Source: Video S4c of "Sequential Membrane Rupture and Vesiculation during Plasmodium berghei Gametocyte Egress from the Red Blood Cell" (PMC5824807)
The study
The authors film gametocytes, the sexual blood stages of this rodent malaria parasite, as they leave the host red blood cell after activation. The parasite lies within two membranes, the parasitophorous vacuole membrane and the red blood cell membrane. Live films are compared with antibody labelling and electron microscopy.

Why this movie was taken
It is one of the representative live recordings of females, the third and last part of one recording (Female 4; S4a and S4b, one minute each, come before it). Infected mouse blood was diluted 1:100 in activation medium containing xanthurenic acid; observation generally began about 2 min later. Single panel, differential interference contrast, 100x objective, high-speed camera, no fluorescent marker; greyscale only. The parasite strain is not stated for this movie. Stated duration 54.82 s; many file frames are repeats. No clock, scale bar or label marks the cell of interest; other blood cells are in view.

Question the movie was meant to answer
What happens to the female gametocyte, its host cell and the surrounding membranes during this part of the recording, and when?

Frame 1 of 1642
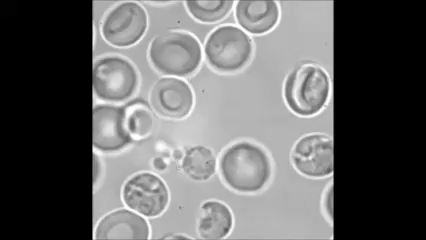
A female gametocyte in mouse blood lives inside two nested membranes, the parasitophorous vacuole membrane and the host red cell membrane, with haemoglobin-rich host cytoplasm between them. Work elsewhere shows that a temperature change and xanthurenic acid activate it through cGMP and calcium signalling, and that osmiophilic-body proteins help it break first the vacuole membrane and then the red cell membrane (PMC7349110). Without a membrane marker, this recording can show shape, haemoglobin loss and rupture, but a vacuole break only indirectly.

Activation is already minutes old in this last part, and the main exit event is behind us. In the first part of the same recording, about 86 seconds before this frame, the granular body near the centre shot a stalk of material through one point of its edge. That makes it Female 4. Its outline later shrank from about 0.87 to 0.70 of the width of the large smooth red cell beside it. Here it has no visible haemoglobin-filled host, and the small spherical bodies beside it are probably what that material became.

The rest of the field is mixed. Smooth, pale-centred red cells still hold their haemoglobin and appear uninfected, while several others contain grainy material that probably belongs to parasites. In the cell at the upper right, a curved cleft separates a granular body from a crescent of smooth host cytoplasm, as expected of a parasite still enclosed.

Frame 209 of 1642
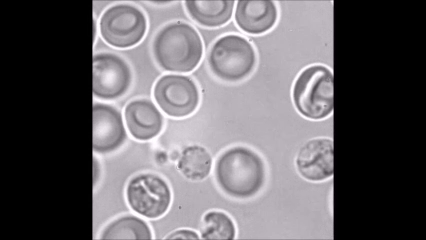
No host cell opens in these first 7 seconds, so the exit barriers appear to hold and the parasites are still between steps. In the enclosed cell at the right, the smooth host crescent stays dense beside the cleft, so the red cell membrane is still retaining haemoglobin. The cleft persists while the cell drifts partly out of view, but it cannot show whether the vacuole membrane is intact, since a break there need not release haemoglobin.

In the grainy cell at lower left, a branched pale gap becomes one oblique slit. The parasite may be shifting inside its host, though changing focus could also do this. The notched cell at the bottom looks rounder, then hooked again, which fits rolling better than rupture.

The central granular body stays round without swimming, still compatible with an emerged female, which lacks flagella. The largest change is passive: an apparently uninfected red cell slides off its neighbour and settles flat.

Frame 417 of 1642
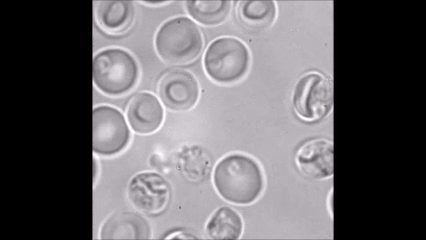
The exit barriers still hold through about 14 seconds: no host cell opens and no parasite escapes. In the enclosed cell at the right, the smooth haemoglobin crescent and cleft persist. The crescent looks paler at the end, but intact neighbours lose contrast too as focus shifts, so this is not evidence of haemoglobin leaking out. The vacuole membrane's state remains hidden.

The notched cell at the bottom keeps its hook until about 9.6 seconds, then loses it and ends with a blunt, more compact outline. It probably turned, although rounding by an activated parasite is possible. At lower left, the single slit looks branched again; that reversal favours a focus effect over parasite movement.

The new focal plane reveals small ring-like inclusions in several smooth red cells, including the large one beside the central body; these may be young parasites, so calling all the smooth cells uninfected was too confident. The small cell that settled flat shows only its central dimple. The central body fades to a granular outline, and from about 12 seconds a few small spheres stand out against its rim, probably remnants of the membranes it has left.

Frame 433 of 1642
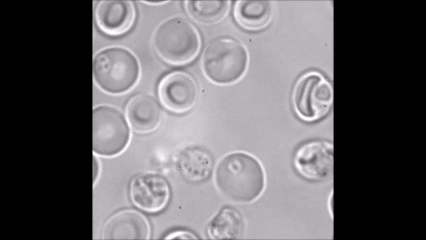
No barrier fails in this half second, at about 14 seconds. Haemoglobin-filled and grainy cells change contrast together while holding their positions, so the focal plane moved rather than any membrane opening.

The new depth does refine the anatomy. In the enclosed cell at the right, a smooth rounded body with its own edge now appears beside the dense crescent, all within one continuous outer border. The host membrane therefore still seems closed, but the earlier simple split into granular parasite and smooth host crescent is less secure: the rounded body could be part of the parasite, a vacuole or a pocket of host cytoplasm.

The central body resolves into scattered dark granules within a faint round boundary. The granules are probably haemozoin, the parasite's haem-waste crystals, which favours a thin, coherent parasite over loose remnants. The inclusions in two smooth red cells also sharpen, supporting young parasites in hosts that still retain haemoglobin.

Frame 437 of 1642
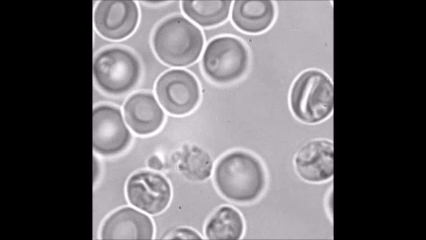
No exit event occurs in this tenth of a second, at about 14.6 seconds. Every cell, including haemoglobin-filled ones with no sign of exit, changes contrast at once and holds its place, so the focal plane jumped again.

The new depth shows the host membranes as continuous outlines. In the enclosed cell at the right, the host border is closed around a long pale cleft, with mottled contents on one side and a smoother, dense crescent on the other. The separate rounded body I described has dissolved into that mottling, so the original reading of a granular parasite beside host cytoplasm regains support. The notched cell at the bottom keeps its blunt oval border at both depths, so turning explains its missing hook better than focus does.

The central body lacks such a border: its rim is irregular and fringed with small vesicles, and a small body lies apart. That fits a female that has already left its host, with membrane remnants still at its surface.

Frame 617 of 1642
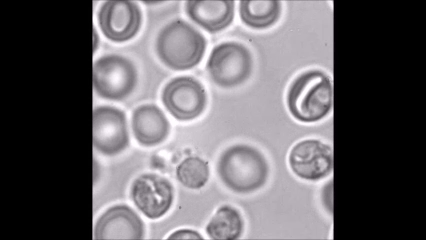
The central body holds a steady size, so no further host shell is visibly being shed from Female 4. Its diameter stays at about 0.70 of the large smooth red cell beside it through 20.6 seconds. It looks like a firm, smooth disc at about 15, 17 and 19 to 20 seconds, and ragged and granular between those times, around 16 and 18 seconds. These reversals follow the focus and are not the cell rounding up. Two small spheres stay against its rim as it drifts, so they are probably attached membrane remnants. One or two dark dots stay fixed while the cells move and are specks in the optics, but the other granules travel with the body and may still be haemozoin.

In the enclosed cell at the right, the host membrane stays closed and the dense crescent persists, so haemoglobin is still held in. The smooth rounded body beside the cleft returns for several seconds, so it is probably a real compartment, of unknown identity.

The bottom cell's hook reopens, then becomes shallow, suggesting a real surface indentation seen at changing angles or depths rather than rupture.

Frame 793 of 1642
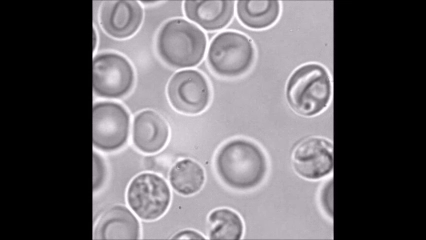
No exit is visible through about 26.4 seconds: the enclosed parasites remain behind closed host borders, and no cell shows the abrupt, lasting haemoglobin loss expected when a red cell membrane opens. In the host at the right, the smooth rounded compartment sharpens beside the dense band. A small dark body in a pale surround stands out near the cleft's end from about 23.5 seconds. A similar body showed there in the first seconds and again at about 12.6 seconds, so it is probably a lasting parasite inclusion or vesicle rather than something newly formed.

The central body stays coherent at an unchanged size, its granular rim coming and going with focus. The small spheres at its edge stay with it until about 25.7 seconds and then blur, probably because they lie at another depth.

The grainy cell below the enclosed one shows a faint second rim, but smooth red cells do too, so it does not establish membrane separation. The bottom cell's notch deepens again without its contents spilling. Two smooth red cells lose contact, probably by drift.

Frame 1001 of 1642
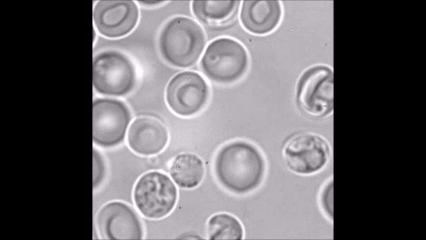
No barrier gives way through about 33.4 seconds, so the enclosed parasites are still waiting, or are past a vacuole break that this contrast cannot show. Smooth red cells fade at about 28 seconds as focus sweeps, then darken again within a second, so their haemoglobin is still inside. In the host at the right, the red cell border stays closed beside the dense band. Its small dark body disappears as the focus shifts at about 29 seconds, then returns in the same place, so it is a lasting structure at one depth rather than something newly secreted.

A new bright glow builds up beside the smooth red cell at the upper left from about 29 seconds. It is probably another cell above the focal plane: in the earlier parts of this recording, similar glows turned into cells that sank and settled.

The grainy cell below the enclosed one drifts fully into view. Branching dark bands divide its contents, with a thin pale margin beneath a continuous outer rim, but the bands change with depth. The lower-left slit likewise appears and branches again.

The central body stays whole and does not swim. Its vesicles stay nearby, turning from dark to bright as focus sweeps, as closed, rounded remnants would.

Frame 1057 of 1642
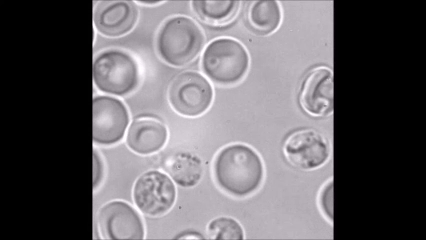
The exit barriers still hold through about 35.3 seconds, with no host opening and no parasite escaping. In the host at the right, the dense outer band darkens within a third of a second, then pales as focus returns and passes beyond its starting depth. Smooth red cells change contrast with it, so this is not haemoglobin leaking out. At the last depth the pale "cleft" looks like a grey crescent with bright edges, so I was too firm in treating it as an empty gap; it may be smooth host cytoplasm acting as a lens.

The slit in the lower-left grainy cell appears and vanishes in the same sweep, strengthening the focus explanation over parasite movement.

The central body keeps its granules and neighbouring vesicles while its edge fades. Its weak contrast beside haemoglobin-filled cells supports a thin parasite without a full host around it, probably already emerged. The large smooth cell beside it reveals a small ring-like inclusion, possibly a young parasite.

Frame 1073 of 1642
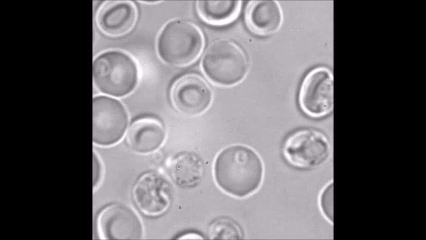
No barrier opens in this half second, to about 35.8 seconds. Several smooth red cells, including the large one with the ring-like inclusion, fade almost to ghosts and then regain their dark interiors and their inclusions. Lysed cells would not recover, so the host membranes have kept their haemoglobin and only the focus swept out and back. A genuine host opening would have to leave a cell pale after such a sweep.

In the enclosed cell at the right, the dense band stays inside a closed outer border throughout. In the grainy cell below, a rounded grey body bordered by dark bands now stands out within the rim. It could be a parasite still held by its host, though it emerges with the focal change.

The central body keeps its dotted, rounded outline at every depth. The small bodies beside it brighten and dim but remain close, consistent with membrane remnants around an already emerged female.

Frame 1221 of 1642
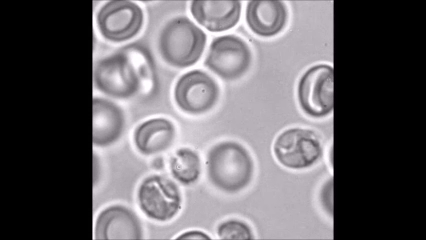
No exit is visible through about 40.7 seconds, and the surviving haemoglobin contrast again argues for sealed hosts. The large smooth red cell fades almost to a ghost at about 39 seconds, then darkens again within a second as focus returns, with its ring-like inclusion briefly visible.

The most striking change looks like a release but probably is not: a bright body with a dark centre resolves beside the smooth red cell at the upper left. A diffuse glow already marked that spot, so this is most likely another cell at a different height coming into focus, while its neighbour keeps its contents.

In the grainy cell on the right, a compartment with a sharp dark edge now stands out, which may be part of the parasite or a vacuole. The host rim beside it looks faint, but nothing protrudes. The enclosed cell above keeps its closed border and its long pale cleft. The central body returns to the compact disc seen earlier, confirming that this shape depends on focus; its small companion stays close.

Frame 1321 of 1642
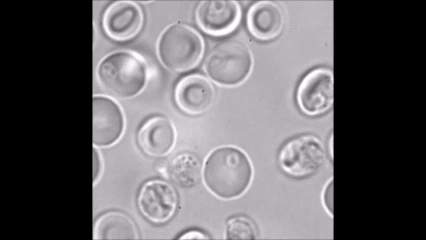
No host opens and no parasite leaves through about 44.1 seconds, but two red cells do move relative to each other. The bright body beside the smooth cell at the upper left slides across it, and at about 43.5 seconds, near the starting focal depth, it still overlaps that cell much more than before. So focus alone cannot explain its appearance, as I had suggested. It is probably a tilted cell tumbling over its neighbour, passively as far as I can see. The underlying cell ends smooth and haemoglobin-filled, with a small ring-like inclusion, which argues against a release from it.

The final focal change brings a cluster of dark granules back into the faint central body. Unlike the fixed speck among them, they come and go with depth, so they probably lie in the cell and could be haemozoin. This favours a thin, emerged parasite. The enclosed and grainy cells at the right keep continuous borders, though their internal compartments look different at this depth.

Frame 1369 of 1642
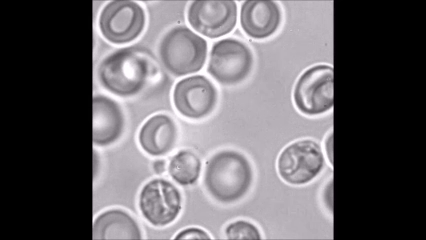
The barriers still hold through about 45.7 seconds. The smooth red cells, including the large one beside the central body, fade nearly to ghosts, recover within about half a second, then darken further as focus passes its starting depth. The hosts have therefore kept their haemoglobin.

The central body again becomes a compact, firmly edged cell, distinctly smaller than the neighbouring red cells, which fits an emerged female without a full host around it. Its contrast is strong at this depth, so I relied too much on its faintness when calling it thin. Its companion turns from a bright spot into a small grey sphere with its own edge, probably a sealed vesicle or membrane remnant that has stayed nearby.

At upper left, a faint second rim now extends past the underlying cell around the bright patches, supporting an overlapping cell over released contents. The enclosed parasite at the right remains within a closed border, and the lower-left slit returns with the focus.

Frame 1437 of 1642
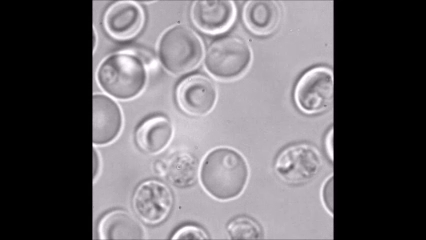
No barrier fails through about 48 seconds, and the host cells still behave as sealed compartments. The large smooth red cell keeps an even haemoglobin-filled interior, and its ring-like inclusion, probably a young parasite, becomes sharp at the last depth. In the enclosed cell at the right, the small body near the cleft's end reappears within the same closed border, so it is a retained structure, not something escaping.

The upper-left pair moves most. At matching focus, the bright patches change shape and the overlying cell's rim emerges; by the end, the lower cell is a complete, sharply bordered disc with its inclusion inside. This strengthens passive tumbling of a neighbour over parasite release.

The central body gains small bright patches over its upper rim from about 46.7 seconds. They are probably vesicles lying above the focal plane, since its known vesicles also turn bright out of focus, and nothing is seen leaving the cell to form them. The body then fades to a dotted outline within the final focal change, its companion still beside it, consistent with a female that emerged earlier. The lower-left slit comes and goes twice with focus, making parasite movement there unlikely.

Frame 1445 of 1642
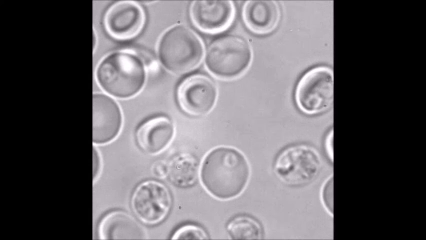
No barrier fails in this quarter second, to about 48.2 seconds. The enclosed parasite at the right keeps its closed host border and dense band, and the smooth red cells keep even, haemoglobin-filled interiors. At nearly constant focus, this is a cleaner sign of sealed hosts than the earlier sweeps, though too brief to exclude a slow leak.

The central body's dark granules and rounded outline become slightly clearer, and its companion changes from a hooked bright spot to a small rounded body with a faint rim. That fits a closed vesicle or membrane remnant lying beside an already emerged female, but a slight tilt or depth change would reveal the same shape, so I would not call it new vesicle formation. The lower-left grainy cell drifts away by a small fraction of its width with its internal branching pattern intact, which is passive movement of the whole host rather than parasite motion inside it.

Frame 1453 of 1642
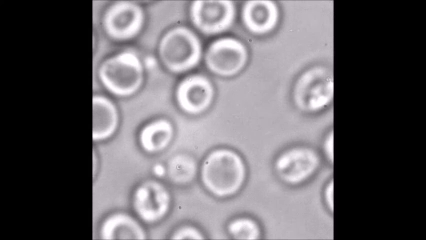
No barrier fails in this quarter second, to about 48.5 seconds. The large smooth red cell passes through a near-invisible state and then regains strong contrast in reversed form, with a broad bright rim. A focus jump explains that, since a cell that had lost its haemoglobin would stay weak on both sides of focus.

This depth makes the cells comparable as lenses. The smooth red cells and the two grainy cells, at lower left and right, all bend light strongly, so the grainy cells probably still hold dense contents, from host haemoglobin, parasite or both. That weakens my suggestion that the right-hand one has little haemoglobin left. The central body stays a pale, weak disc, as expected of a female that has left its haemoglobin-filled host.

Its companion concentrates light into a bright spot, so it is probably a rounded, fairly dense vesicle rather than a loose membrane sheet.

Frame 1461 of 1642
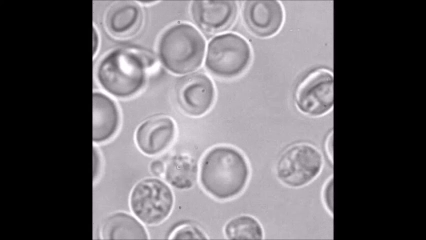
No barrier fails in this quarter second, to about 48.8 seconds. The large smooth red cell passes through a ghost-like state and returns with a dark, even interior and its ring-like inclusion, so the focus swung back and the haemoglobin stayed in.

The central body behaves differently: between its dark granules it stays close to background, as it did on the other side of focus. That supports a female without a haemoglobin-filled host around it. Its companion changes from a bright spot to a small rimmed sphere, as a closed vesicle would.

The lower-left grainy cell replaces its slit with a branching network reaching nearly to the rim. Its contents therefore nearly fill the host, perhaps a gametocyte still inside, and the slit is only one optical view of them. At upper left, the overlying cell's rim arches beyond the intact lower cell and encloses the second bright patch, again favouring overlap over release.

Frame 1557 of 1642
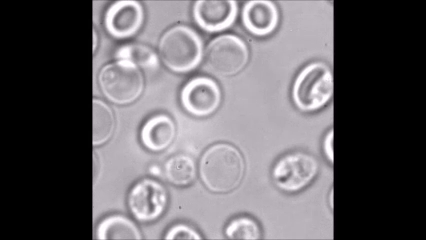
No exit barrier fails through about 52 seconds, and the clearest movement is between host cells. At upper left, the lower red cell slides gradually away from its tilted neighbour over the last two seconds or so, while keeping a complete rim and its small ring-like inclusion. The neighbour now reads as a separate cell with bright ends and a darker middle, so passive separation fits far better than parasite release.

The large smooth cell is still dense half a second before it turns ghost-like, as several others do when focus jumps, so lysis is unlikely, though recovery is not yet shown.

The enclosed parasite's cleft turns from bright to dark while the haemoglobin-rich rims do the reverse, as do the pale centres of normal red cells. That favours a low-density space or thinned host region, weakening my suggestion of a host-cytoplasm lens. The lower-left slit inverts likewise, probably a groove in the contents.

The central body stays rounded beside its vesicle, and the bright patches over its upper rim persist and strengthen. They probably mark vesicles lying above it, since the body itself neither shrinks nor spills anything.

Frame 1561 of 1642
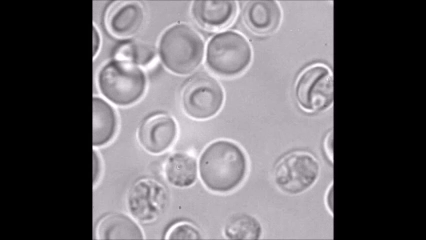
No exit barrier fails in this eighth of a second, to about 52.1 seconds, and the recovery I was waiting for has now come. The large smooth cell returns from its ghost state with a dark, even interior and its ring-like inclusion, as do other faded red cells, so the focus jumped back and their haemoglobin never left.

In the enclosed cell at the right, a sharp curved boundary now separates the mottled parasite side from a smooth crescent within the closed host border. The cleft therefore looks more like the thinned middle of a host-cytoplasm crescent than an empty space, though this contrast cannot say which membrane forms the boundary. The rounded compartment beside it is sharp again.

The central body regains a compact, granular disc with a definite edge, still compatible with an emerged female. Its companion is barely resolved at this depth, so I cannot say whether it has moved. In both grainy cells the internal partitions sharpen, but nothing spills out.

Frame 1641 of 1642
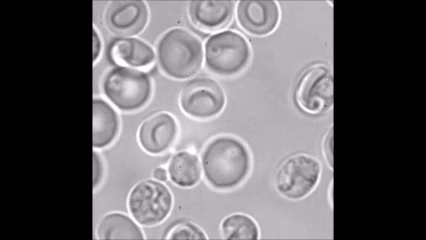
The recording ends at about 54.8 seconds with no host cell opened and no exit seen. Female 4, the central body, had already emerged: it expelled material in the first part of the recording and has kept a steady size here, about 0.70 of the width of its large red cell neighbour. It finishes as a compact, granular cell without swimming or visible division. Its companion resolves again as a small, sharply edged sphere beside it, so it had not left. A bright patch also remains over the body's upper rim, probably another vesicle above the focal plane. Both are probably sealed membrane remnants; which membrane they came from needs antibody labelling or electron microscopy.

The large smooth red cell fades once more with focus at about 54.3 seconds and darkens again before the end, so its haemoglobin is still inside. The lower-left grainy cell shows a complete, smooth rim filled by its branching contents, fitting a gametocyte still enclosed. In the host at the right, the rounded compartment changes from bright to dark with focus, but the outer border holds.

The upper-left pair now lies almost side by side, each with its own outline, making passive separation the best explanation. Any vacuole membrane break remains untimed.

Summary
In gametocyte egress, activated parasites must breach first the vacuole membrane around them and then the host red cell membrane; other work supports this order (PMC7349110). This last part shows the aftermath, not the breach. The compact granular body near the centre is Female 4: in the first part of the recording it shot out a stalk of material about 86 s before this part begins. Here it has no haemoglobin-filled host, keeps small spheres beside it, does not swim, and holds a steady diameter of about 0.70 of the large red cell next to it. Its switches between smooth disc and ragged outline follow focus.

The parasite-containing cell at the right keeps a closed visible border and dense host crescent, and the two grainy cells spill nothing. Smooth red cells fade several times, around 14, 28, 36, 39, 45, 48, 52 and 54 s, but recover, so their membranes keep haemoglobin in. From about 29 s a glow beside the upper-left red cell marks another cell, probably sinking; from about 41 s it tumbles across that neighbour, and the two separate by 54.8 s with both outlines intact. This movement looks passive.

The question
The movie answers only partly, because exit came earlier. In S4a, at about 34 s, material leaves through one point of Female 4's edge and spheres appear beside it. Its outline, about 0.87 of the neighbour's width at first, falls to about 0.70 during the first half minute of S4b, consistent with the host envelope being opened and then lost. In this part that width no longer changes, so no further shedding is visible; frames 1, 617, 1221 and 1641 show the female persisting with membrane-bound remnants. No rupture of either membrane can be timed here, and without labels the expelled material cannot be assigned to the vacuole or the host membrane. The enclosed cell at the right stays visibly closed for 54.8 s; a vacuole break inside it would be invisible.

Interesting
Several spheres accompany Female 4. They turn from grey, rimmed balls to bright spots as focus changes, so I am fairly confident they are closed vesicles. One stays resolved beside it to the end. From about 46.7 s bright patches also persist over its upper rim, probably vesicles at another height, so fewer sharp spheres does not mean that the others left. Their origin is unknown. Label a red cell surface protein and a vacuole membrane protein, and film in three dimensions.

The grainy cells stay enclosed in the same activation medium through all three parts, nearly three minutes. They may be late-responding gametocytes or asexual parasites that cannot respond. Confidence in either reading is low. A reporter line marking males and females separately, filmed from activation, would distinguish them.

A rounded compartment reappears beside the cleft in the right-hand cell. It is probably real, but could be a vacuole, a host pocket or part of the parasite. Membrane labels followed by electron microscopy of the same cell would identify it.

